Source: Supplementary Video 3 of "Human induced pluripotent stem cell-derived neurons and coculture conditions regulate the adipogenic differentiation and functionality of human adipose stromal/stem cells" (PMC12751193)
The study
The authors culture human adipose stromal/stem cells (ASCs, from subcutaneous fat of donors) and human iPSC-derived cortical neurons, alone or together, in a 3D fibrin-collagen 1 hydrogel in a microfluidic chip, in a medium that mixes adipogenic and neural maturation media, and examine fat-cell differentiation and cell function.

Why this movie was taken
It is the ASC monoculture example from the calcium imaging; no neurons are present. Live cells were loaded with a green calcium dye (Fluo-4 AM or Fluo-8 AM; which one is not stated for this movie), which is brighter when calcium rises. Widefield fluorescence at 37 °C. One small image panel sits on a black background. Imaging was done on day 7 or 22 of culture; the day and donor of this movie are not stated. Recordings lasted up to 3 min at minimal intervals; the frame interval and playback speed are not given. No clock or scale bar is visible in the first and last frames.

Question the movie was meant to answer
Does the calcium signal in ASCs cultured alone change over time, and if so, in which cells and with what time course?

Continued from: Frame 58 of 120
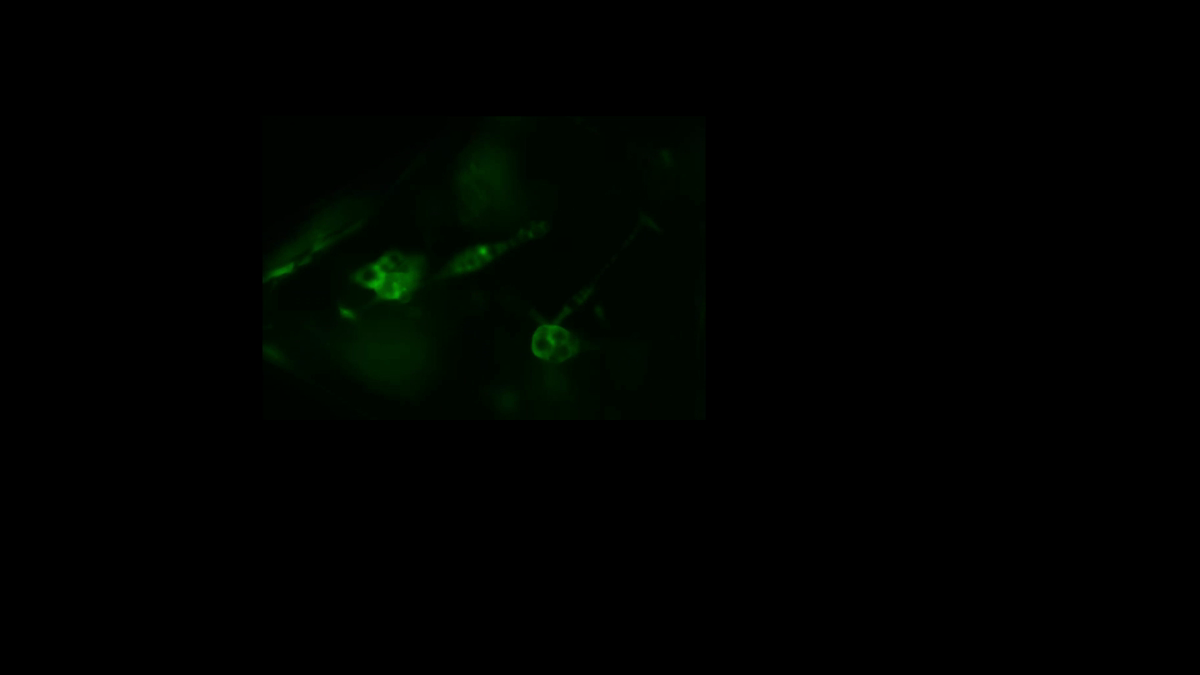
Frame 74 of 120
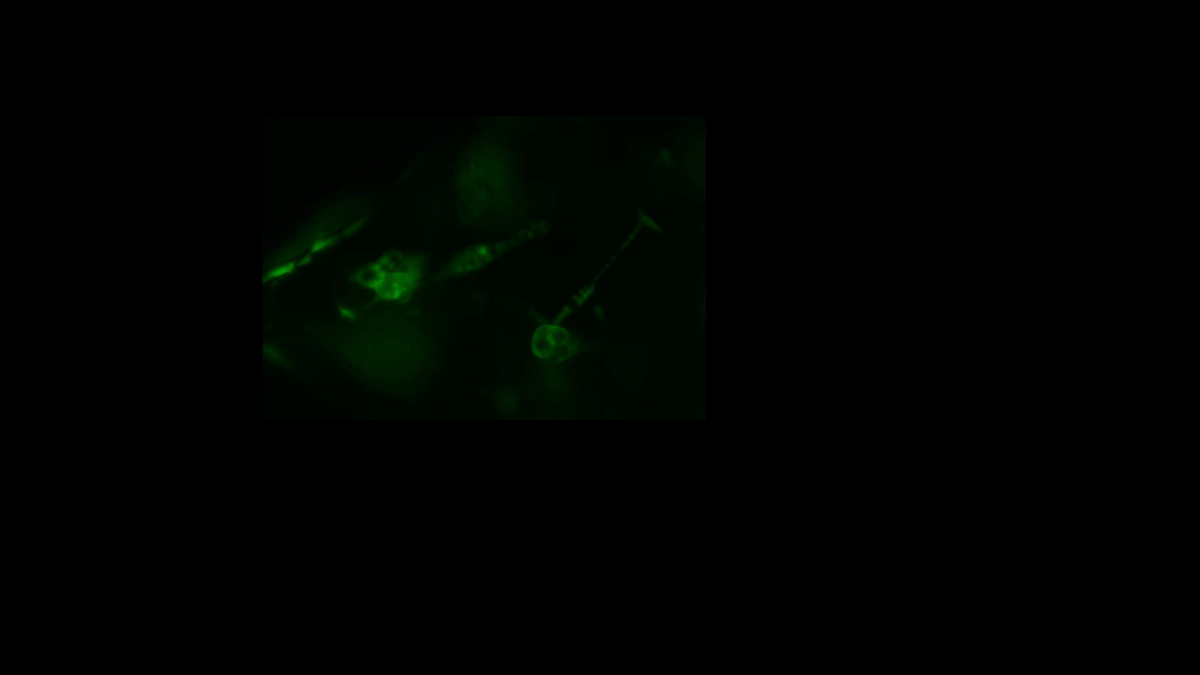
The rise that began in the rimmed cell now travels along the beaded process leading away from it to the slender cell at its far end, while calcium in the rimmed body falls by about a fifth. The dye signal reaches half of its gain first in the thick beads, then along the thin thread, and last at the tip, where it is still building at the end; the beads level off near frame 72. This ordered advance makes the faint link noted earlier a genuine gain and is a slow, broad front. It fits regenerative calcium release moving outward, or coupling through gap junctions or released ATP if two cells meet there. The small neighbour beside the process stays flat, arguing against a field-wide change. A blurred body at the edge of the field beyond the tip also brightens, so separate cells rising in turn remain possible.

The slender cells beyond the cluster climb in order too: the end segment first, topping out near frame 69, then the middle segment, then the tapered end, the last two still rising. The elongated cell, the beaded stretch past it and the cluster's strands dim, consistent with clearance. The strand toward the spindle-shaped body gains slightly. The broad blurred group holds level, with no convincing second rise.

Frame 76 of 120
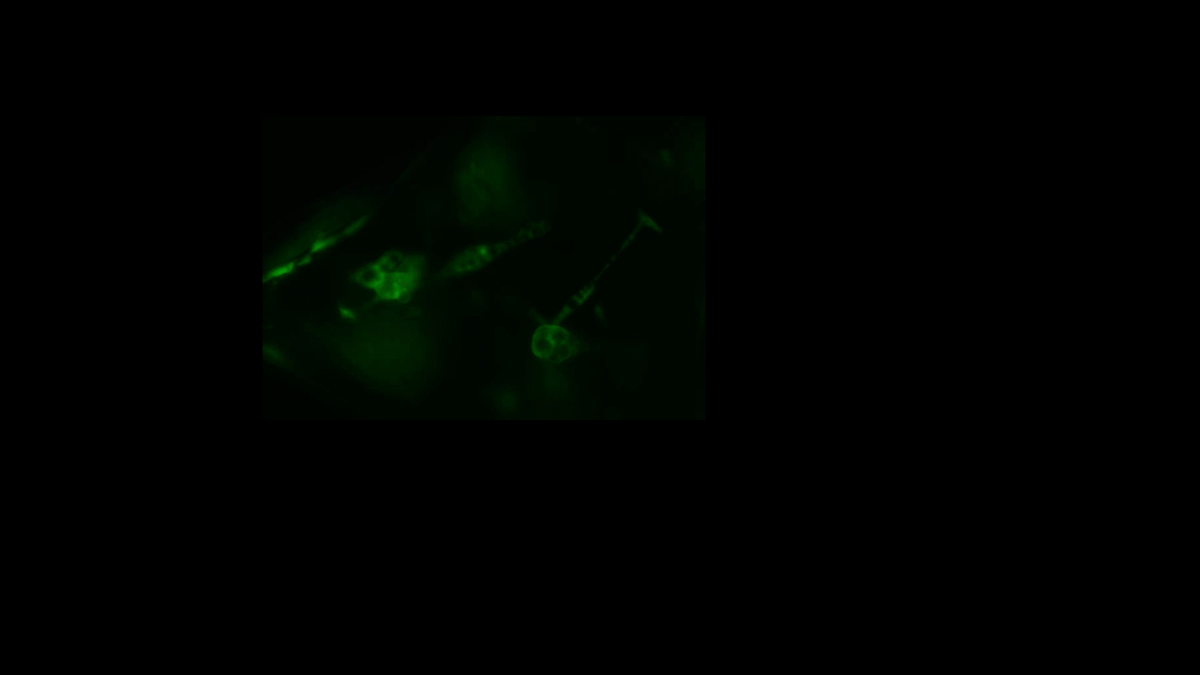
Calcium is probably still rising at the far ends of two chains while the parts that rose first are level or falling. The tip of the process from the rimmed, probably lipid-laden cell gains nearly a tenth in these two frames, the beads nearer the body have stopped gaining, and the rimmed body eases by a few per cent. Slow removal by the pumps in the body and continued release or entry at the tip would give this pattern.

The slender cells beyond the cluster behave alike. Their end segment slips slightly, the middle segment still gains a little, and the tapered end gains most, by about an eighth. The cluster's strands and the elongated cell go on dimming slowly, and the broad blurred group below does not change. No spike or synchronous response appears.

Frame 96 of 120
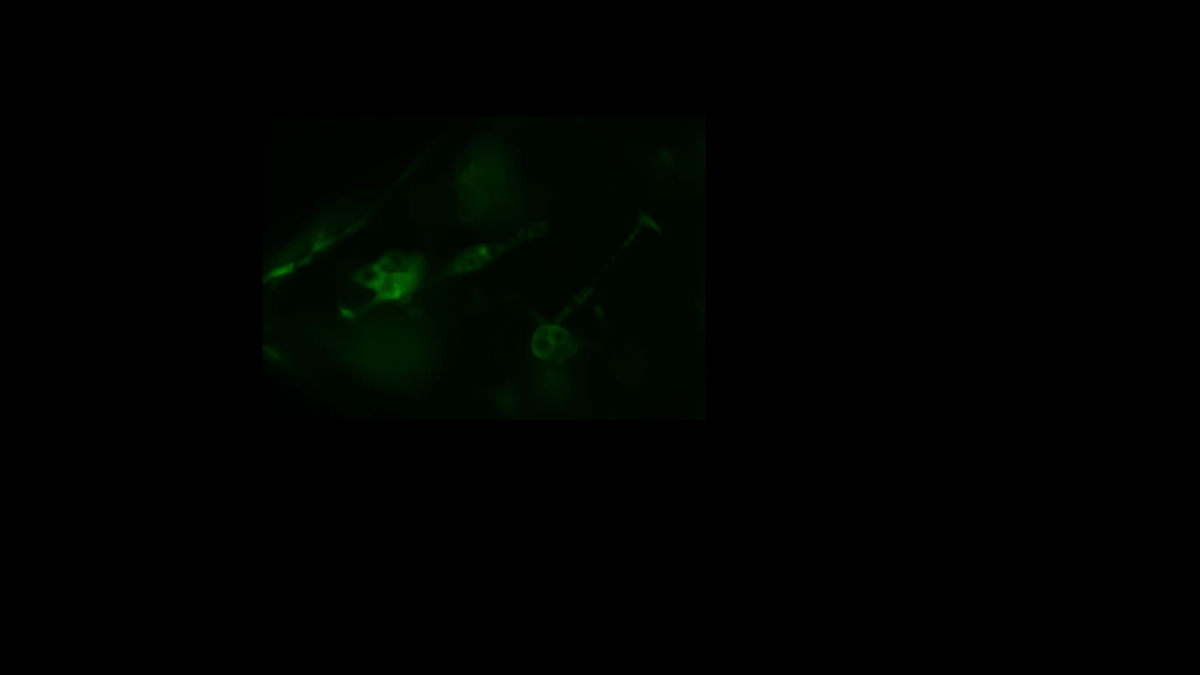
Most of the stromal cells that had raised their calcium are now clearing it, while thin processes gain first and then follow. The middle segment and tapered end of the slender cells climb a little further, reach their maximum near frames 81–82, and then lose most of their gain by frame 96. As they turn over, the thin extension past the tapered end brightens from its near end outward between about frames 78 and 86, and eases later. This is probably a faint advancing front, as along the rimmed cell's process, and fits calcium release moving outward. The rimmed cell and its beaded process fade, whereas the tip goes on gaining until about frame 86 and holds longest, suggesting that pumps catch up in the same order.

The strand from the cluster to the spindle-shaped body brightens to a maximum near frame 88, together with the cluster's adjoining lower edge, and both have eased by frame 96. The strand therefore looks real, and the spindle-shaped body is probably the end of a cluster process rather than a separate cell. The dense side stays flat or dims slightly as the void-rich side dims. Bleaching or slight defocus may add to the losses, but cannot explain the gains.

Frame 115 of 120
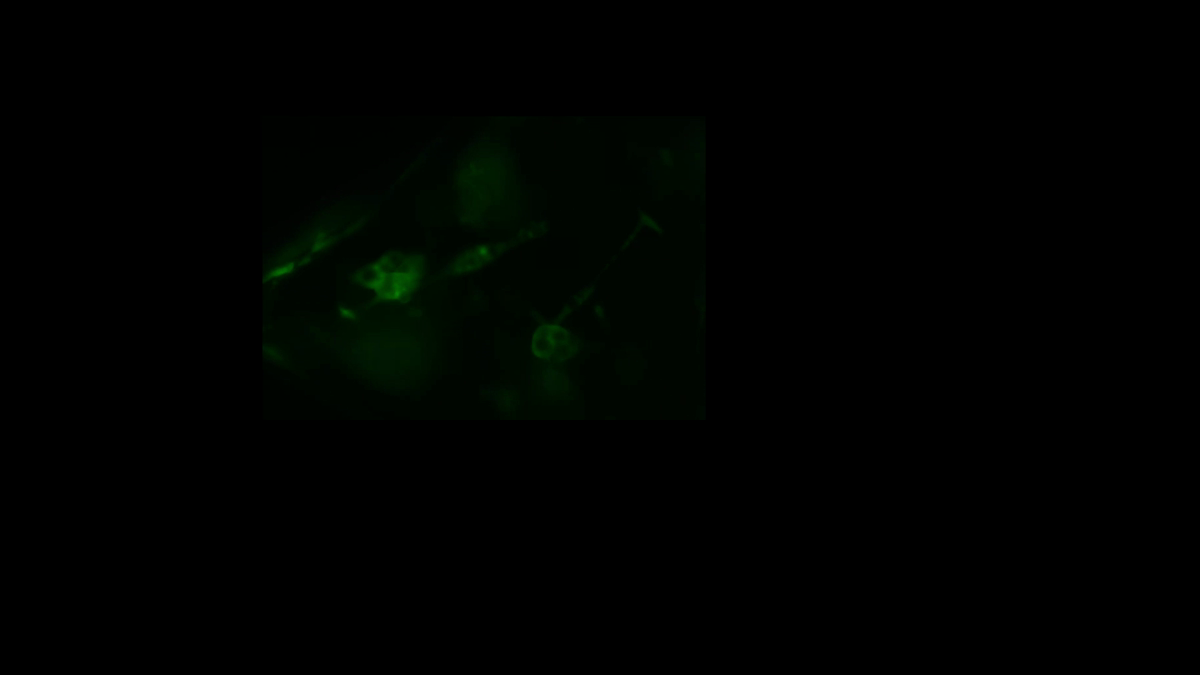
The stromal cells are probably still clearing calcium, with no convincing new rise. In the cluster, the dye signal falls most at the lower edge and along the strand to the spindle-shaped body, which lose roughly a sixth and a fifth of their signal; the dense side and the strands around the probable lipid compartments lose only about a twentieth each. The strand declines throughout the interval, giving up the rest of its earlier gain, while the spindle-shaped body barely changes. That rise and fall, shared with the adjoining edge of the cluster, fits a slow local calcium transient, with SERCA and membrane pumps again exceeding supply. A thin process has a high surface-to-volume ratio, so it could empty faster than a thick cell body.

The rimmed cell has nearly stopped falling and stays somewhat above its starting level, as does the elongated, granular cell. The distant tip of the rimmed cell's process fades most clearly now, and the beads and thread slightly, as expected if clearance reaches the far end last. The slender cells beyond the cluster also dim slightly. Because most changes now point down, bleaching could contribute, and compression may erase faint threads, so this shared decline is not evidence of synchrony.

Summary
Human adipose stromal cells, some probably lipid-laden, carried slow, local calcium signals without neurons. In other ASCs, IP3-dependent ER release and membrane channels raise calcium, and SERCA and plasma-membrane pumps lower it (PMC8533133); the source here was not tested. Times are frame numbers because the real interval is unknown.

Almost every active part rose and fell once, at its own time. The bright cluster's dense side peaked near frame 13 and fell, its lower edge peaked near 33 and its void-rich side near 45. A blurred group below it peaked near 28 and then faded without a clear second rise. The elongated, granular cell climbed from about 21 to 46. The rimmed cell, with its dark, probably fat-filled compartments, began near 28–34 and peaked near 58 at twice its starting signal; its beads followed near 73 and the far end near 86. The slender cells beyond the cluster peaked near 69 in one segment and 81–82 in the next, followed by their thin extension. The strand from the cluster to the spindle-shaped body peaked near 88. By 96–115 nearly all were level or falling, through clearance, bleaching or both.

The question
Yes: calcium-dye signal changes over time in ASCs cultured alone, in several cells and at different times. The clearest are the cluster's three parts, the elongated cell, the rimmed cell with its process and far end, and the slender cells. Rises are gradual, mostly over 10–30 frames, without spikes or population synchrony. If the movie is one complete recording of at most 3 min, frames are at most 1.5 s apart and such rises last at most about 45 s. The answer is partial. Exact durations and rates are unknown, and because each part shows essentially one transient, periodicity cannot be judged. Bleaching, focus and compression make falls and faint changes less certain than rises, and calcium concentration was not calibrated. One large blurred body only dimmed, which may be clearance or bleaching.

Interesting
First, signals advanced outward. From the rimmed body through the beads and thread to the far end, the half-rise came steadily later, from about frame 45 to 73, and the slender cells, their extension and the stretch past the elongated cell showed similar delays. I am fairly sure of the order, unsure of the mechanism: regenerative release within one cell, or coupling between cells. White adipocytes can spread signals through connexin-43 hemichannels and released ATP when external calcium is lowered (PMC8347185). Membrane labelling, faster confocal imaging, and connexin, purinergic or IP3-receptor block would test it.

Second, a cell with large, stable dark compartments doubled its calcium-dye signal. If these are lipid droplets, differentiating fat cells keep spontaneous calcium activity; in another study fewer than 20% of ASCs under adipogenic treatment oscillated (PMC8533133). The rise is certain, the lipid identity only probable. Imaging a spectrally separate lipid dye in the same cells, and comparing activity with droplet content, would test this.

Third, the cluster's three parts peaked in turn, with sharp borders between them and roughly 10–20 frames from one to the next. They may be three adjoining cells passing a signal on, cells active by coincidence, or compartments of one lipid-filled cell. The timing is clear, the cell borders are not. Membrane and nuclear labels would count the cells, and gap-junction or ATP-receptor block would show whether one part triggers the next.

